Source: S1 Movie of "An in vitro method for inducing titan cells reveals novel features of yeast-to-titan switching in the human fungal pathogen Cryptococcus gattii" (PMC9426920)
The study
The authors grow the yeast C. gattii, strain R265, at low density in serum-free RPMI medium at 37°C in 5% CO2 to obtain titan cells (unusually large cells; the paper's size threshold is a cell body above 10 µm), and study their size, DNA content, budding and metabolic state.

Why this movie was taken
The main text cites it for titan cells from a 7-day culture, filtered to keep the largest (over 20 µm) and put back into fresh rich medium (YPD broth). The caption instead describes it only as titan cell formation in vitro, so the exact medium and condition are not certain; the temperature during filming is not stated. Single panel, greyscale transmitted light, no fluorescent marker. The printed clock runs from 00:00:00 to 08:15:00, read as hours:minutes:seconds; 100 frames, so about 5 min apart. No scale bar is visible.

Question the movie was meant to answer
What do the cells do over about 8 h in this condition, and when do any changes in their size, shape or number begin?

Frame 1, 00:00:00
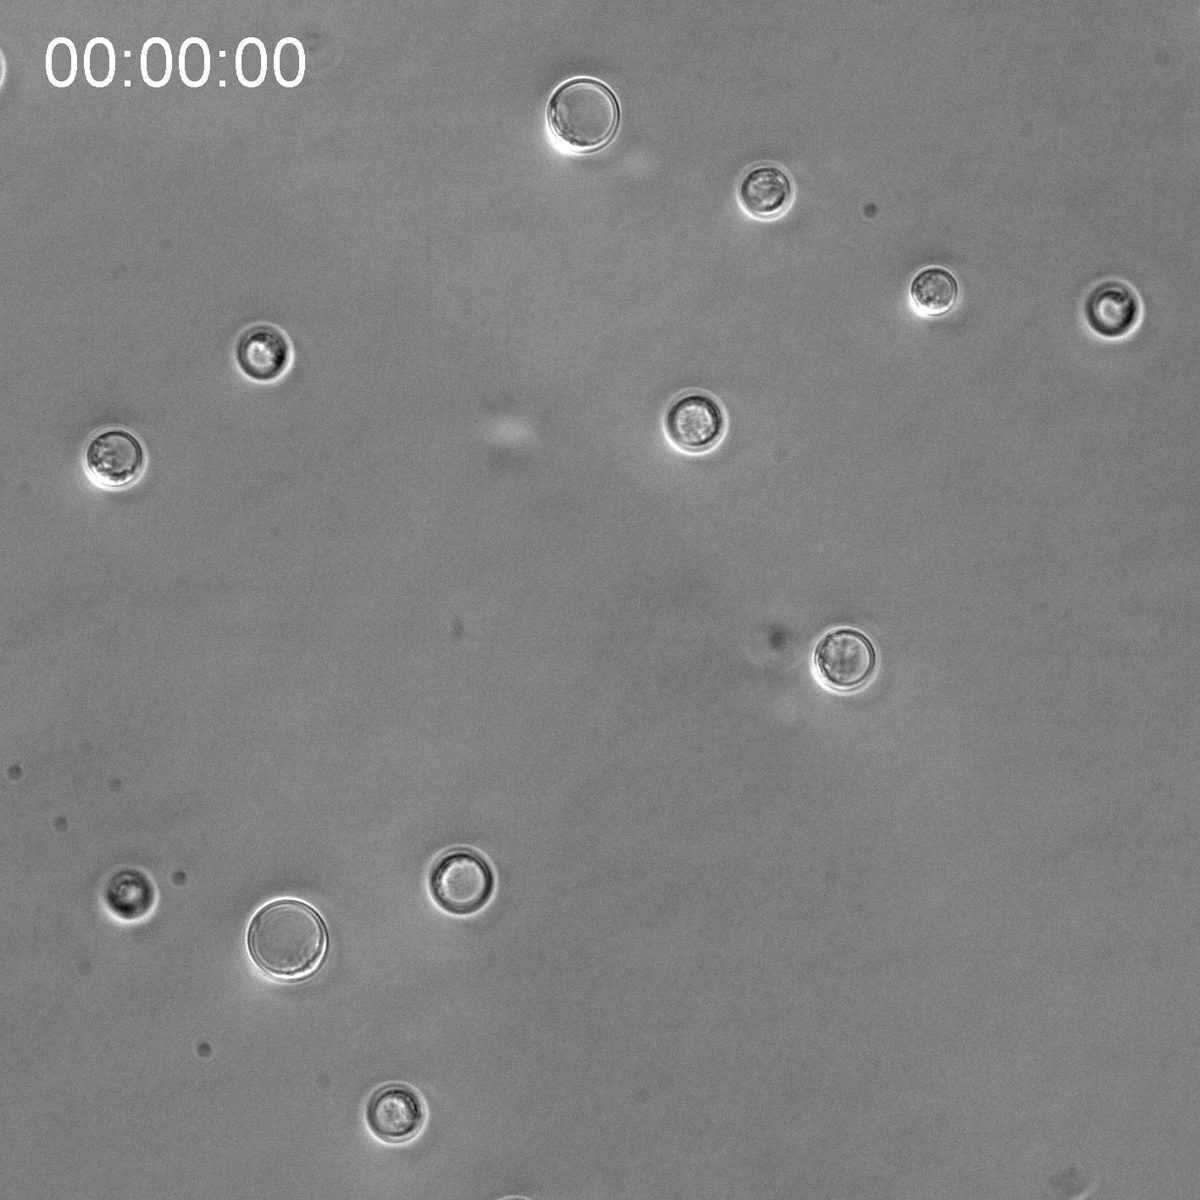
These yeasts sit as single, round, unbudded cells, the expected starting state if they have enlarged without dividing. All twelve whole cells in view stand apart, and none carries a visible bud. A *Cryptococcus* cell is bounded by a rigid wall, usually beneath a polysaccharide capsule that this unstained, transmitted-light view cannot resolve. It normally multiplies by pushing a bud through a locally loosened patch of wall, then moving a nucleus into it. Work on titan cells in this genus shows that growth and DNA replication can continue without matching division, giving large, polyploid cells that can later bud off smaller daughters.

The population is uneven: the widest cells are roughly 1.7 times the diameter of the smallest, or about five times the volume if spherical. The two largest have smooth, clear interiors with granular material pressed against the wall, probably a big vacuole displacing the cytoplasm to the rim. Most smaller cells look more granular, though differences in focus contribute to this. Without a scale bar, I cannot say which exceed the titan threshold.

If this is the transfer into YPD, the movie tests whether fresh nutrients restart budding; under titan-inducing conditions, continued enlargement without buds would be expected. One frame cannot show whether the cells are arrested, or even alive.

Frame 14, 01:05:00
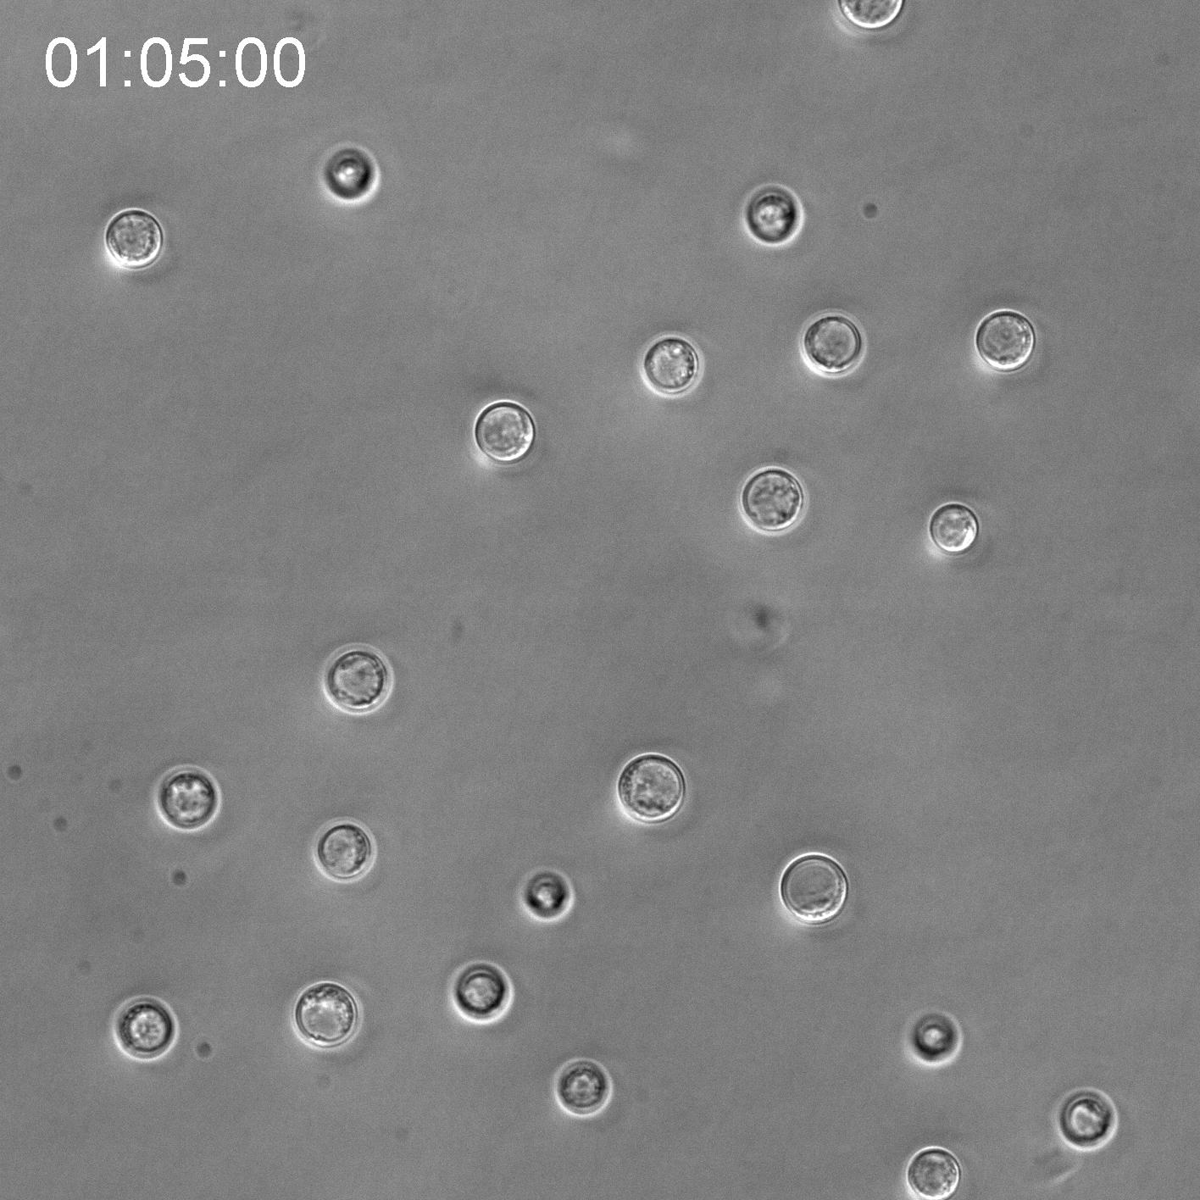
The yeasts remain round and almost all unbudded through the first hour, so division has not clearly restarted. The count rises from twelve whole cells to just over twenty, but it falls as well as rises along the way and different individuals keep appearing. *Cryptococcus* yeasts have no flagella, so liquid flow or movement of the sample is probably carrying unattached cells through the field. New cells here are arrivals rather than daughters.

The exception, seen at 00:40 and 00:45, is one mother with a rounded body about 40% of her width, broadly joined to her wall and looking the same in both views, so it is probably a true bud on one drifting cell. It is too large and too isolated to mark a general restart; it was perhaps left over from the earlier culture. No cell at 01:05 shows a convincing bud.

The turnover also prevents size comparisons: the widest cell now is smaller than the largest at the start, but it is a different cell. If fresh medium was added, this quiet hour would fit a lag in which cells rebuild ribosomes and re-enter the cell cycle before budding, but that remains a guess.

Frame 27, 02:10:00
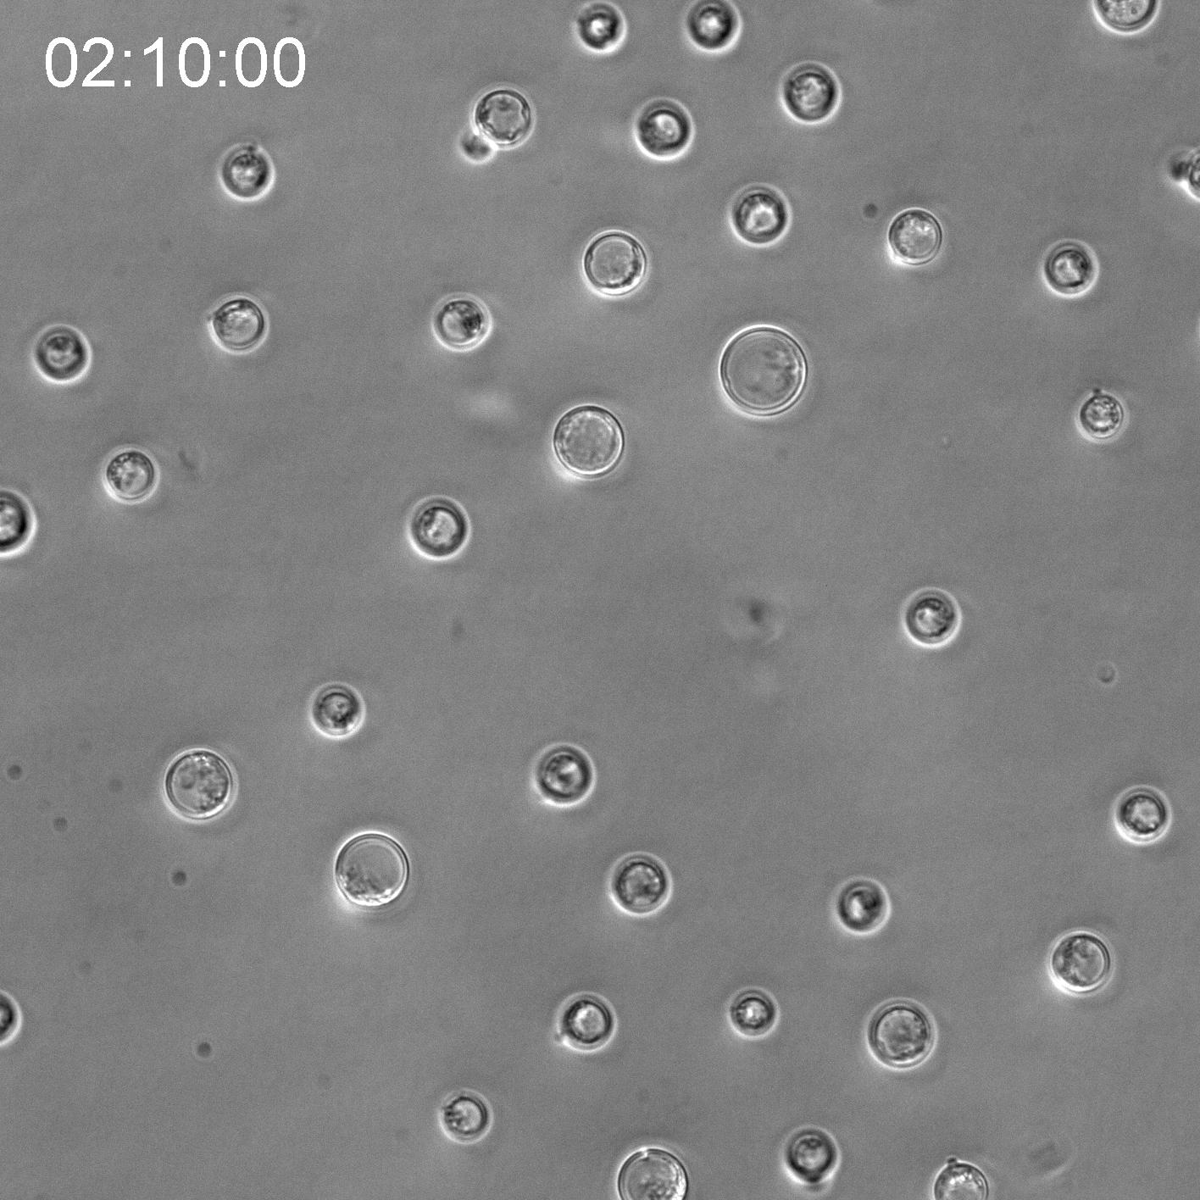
Some yeasts have begun budding, and the first signs come before two hours: isolated cells carry minute wall projections from about 01:20, one has a rounded body about a third of her width at 01:30, and several others show tiny bumps between 01:40 and 01:55. By 02:00 one mother bears a clear bud about 40% of her width, and at 02:10 another medium-sized cell has one nearly half her diameter while at least three others bear tiny projections. Their appearance on several cells makes chance contact or stuck debris less likely, though drift prevents following any one bud as it grows.

In budding yeasts, polarised actin delivers membrane and wall-building enzymes to one patch, so growth switches from the whole surface to a daughter. A lag of this order fits cell-cycle re-entry: starved *C. neoformans* cells rest unbudded, mostly with replicated DNA, and bud again about half an hour to three hours after release (PMC8510536). That supports the fresh-medium reading without proving it.

The response is uneven. The largest cell, about twice the width of the smallest, has no visible bud; it may need longer, or a bud may lie out of view. It drifted in, so its size is not evidence of enlargement. The rise to over thirty cells likewise mainly reflects arrivals.

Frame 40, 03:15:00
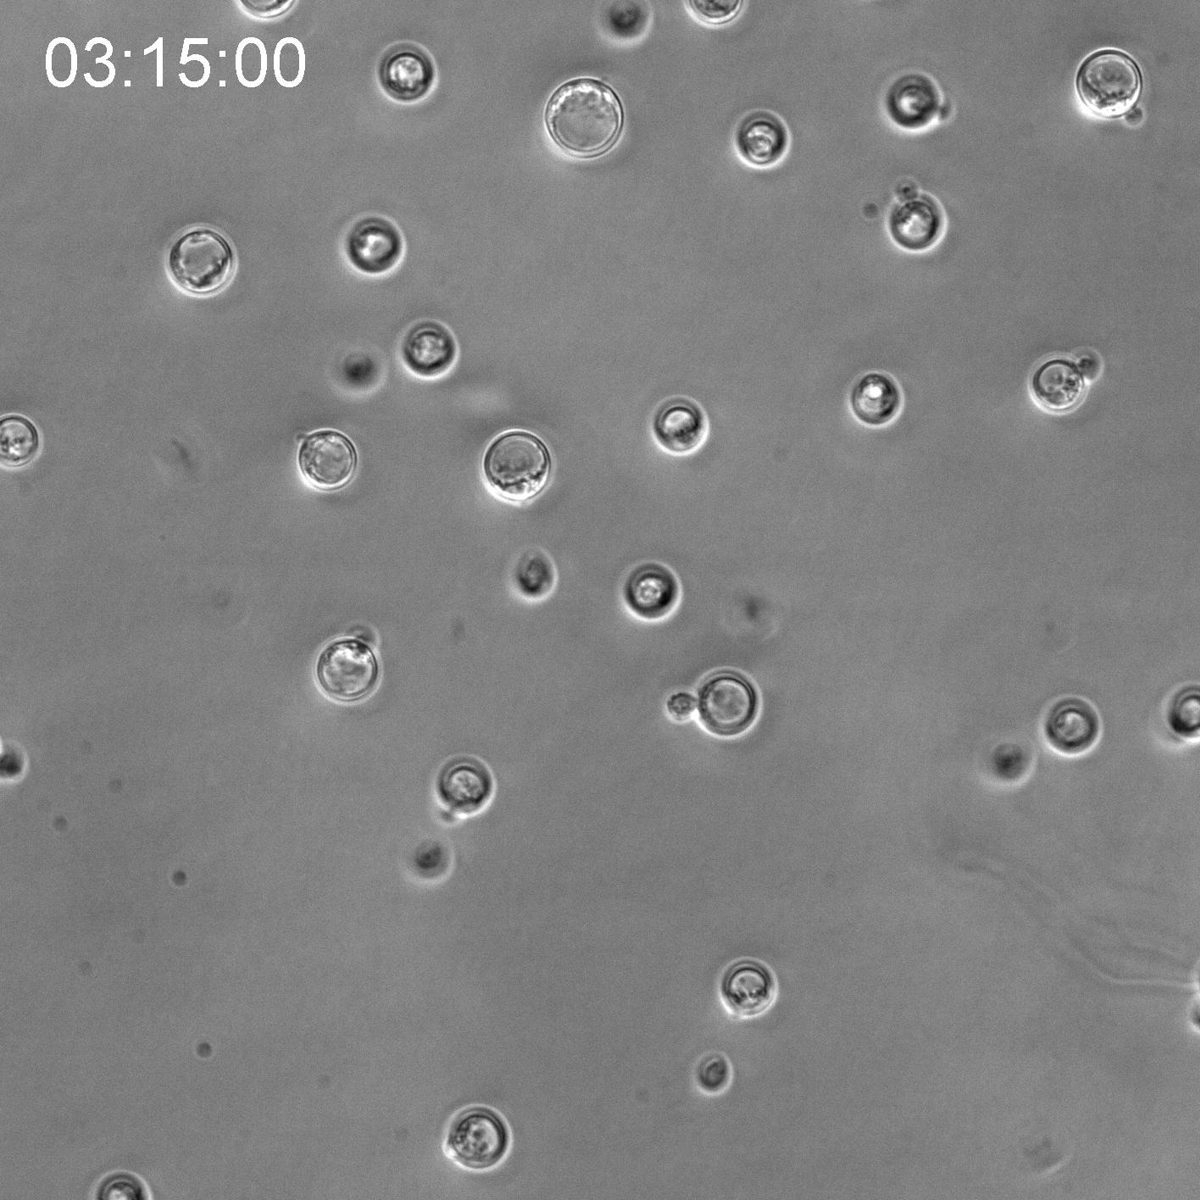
Budding is now firmly established, and some mothers have probably already released daughters. About seven of the full-sized yeasts carry distinct buds, against one clear bud and a few tiny projections at 02:10. Budded cells recur throughout the interval among changing individuals, so chance contacts are now an unlikely explanation. Each mother has a single bud, consistent with growth directed to one wall site. The buds range from small bumps to a body about half its mother's diameter, joined by a narrow neck, so the cells are probably at different stages rather than in step.

A bud half as wide holds only about an eighth of the mother's volume, so these mothers are making much smaller daughters. About five free cells of just that size, smaller than the full-sized yeasts, are now in view, mostly at another depth. One lies in line beyond a mother who also bears a bud on that side, as expected if she has freed one daughter and begun the next. No separation is caught in the act, and some of these small cells could have drifted in.

Some larger cells now bud too, but the widest still shows no convincing bud. Steady turnover of individuals means the cell count cannot yet measure proliferation.

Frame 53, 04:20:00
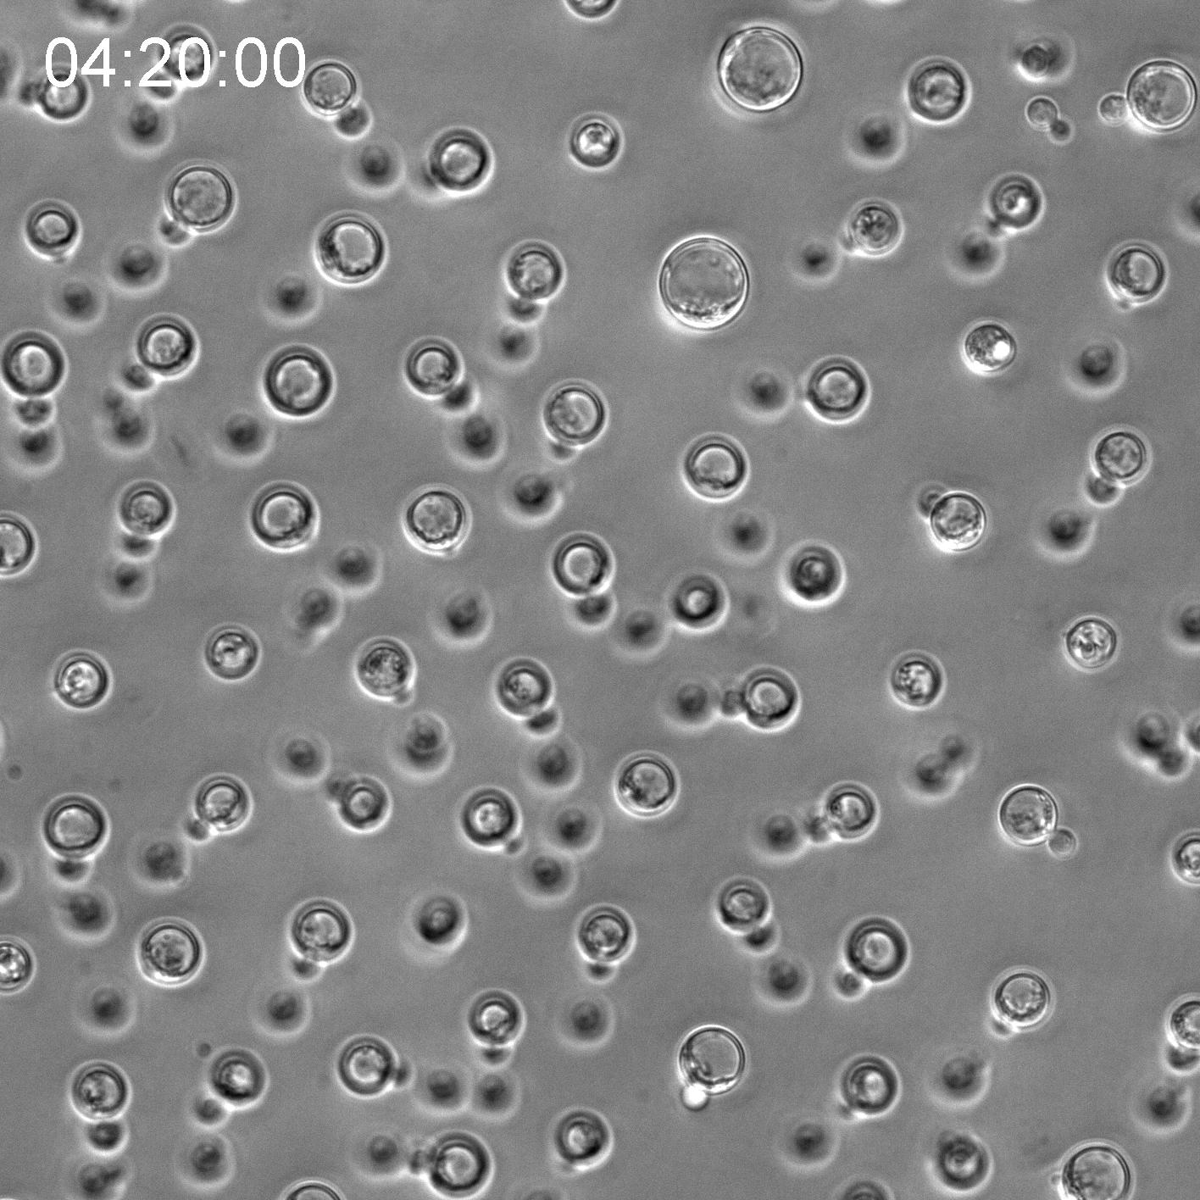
Mothers can now be watched releasing their daughters. Slower drift lets some cells be followed: one mother carries an attached bud at 03:50, a gap opens by 04:10, and the daughter lies clearly apart by 04:20. In budding yeasts, a septum closes the neck and enzymes digest the wall holding the pair together.

Many mothers now have a small free cell nearby, and several form a line of mother, new bud and free daughter. This suggests repeated budding from one wall site, with a cycle of probably under two hours, although settling or flow could also line daughters up on one side. The daughters look dark and blurred because they lie at another depth. The yeasts are reproducing, although the full-sized cells, now about sixty, must mostly have drifted in.

The widest cell stays unbudded and almost unchanged in width from 03:50 to 04:20, so it is either lagging or arrested, unless a bud is hidden.

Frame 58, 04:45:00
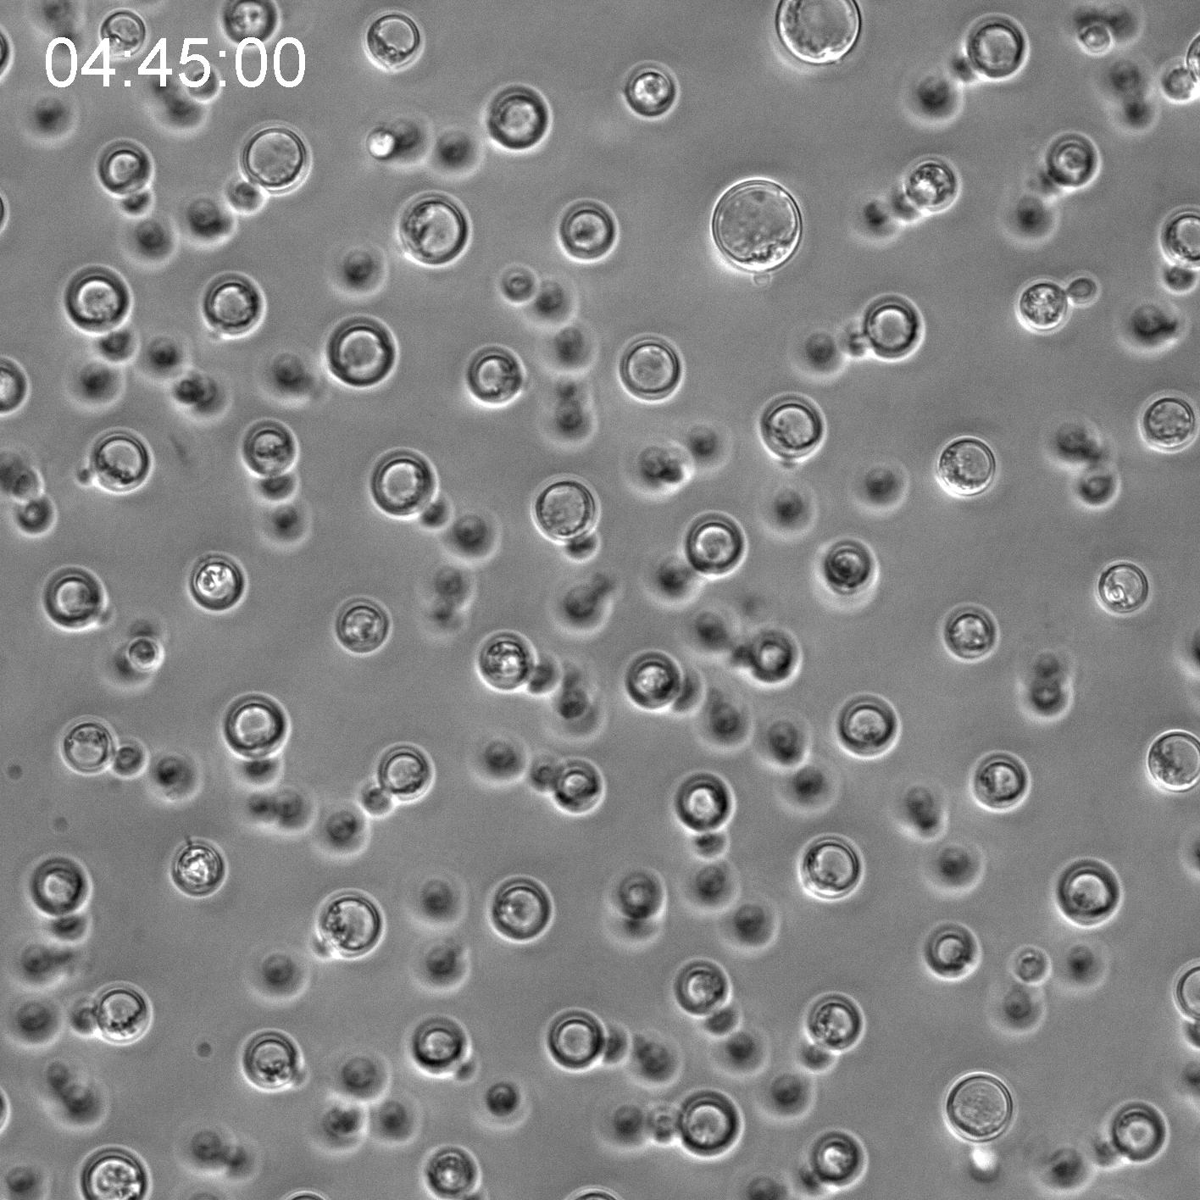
The mothers are now on their next round of budding, and some daughters seem to be starting to divide themselves. One mother that already had free daughters beside it grows a tiny bump into a clear bud, roughly a third of its width, within 25 minutes on the same side. This strengthens the case for repeated budding from one wall site. Several small cells now appear as pairs, probably daughters with buds of their own, although two daughters overlapping out of focus could look similar.

The widest cell is probably joining in: a pale nub is just visible on its edge at 04:40 and is a rounded projection about a sixth of its width by 04:45, while the cell itself stays the same size. If it is a bud, this cell was lagging rather than arrested, perhaps because its larger volume or genome slows re-entry into the cycle. The nub rises from the part of the wall where granular cytoplasm is already gathered in a crescent, which fits a large vacuole filling the rest of the cell. A growing projection would confirm the bud.

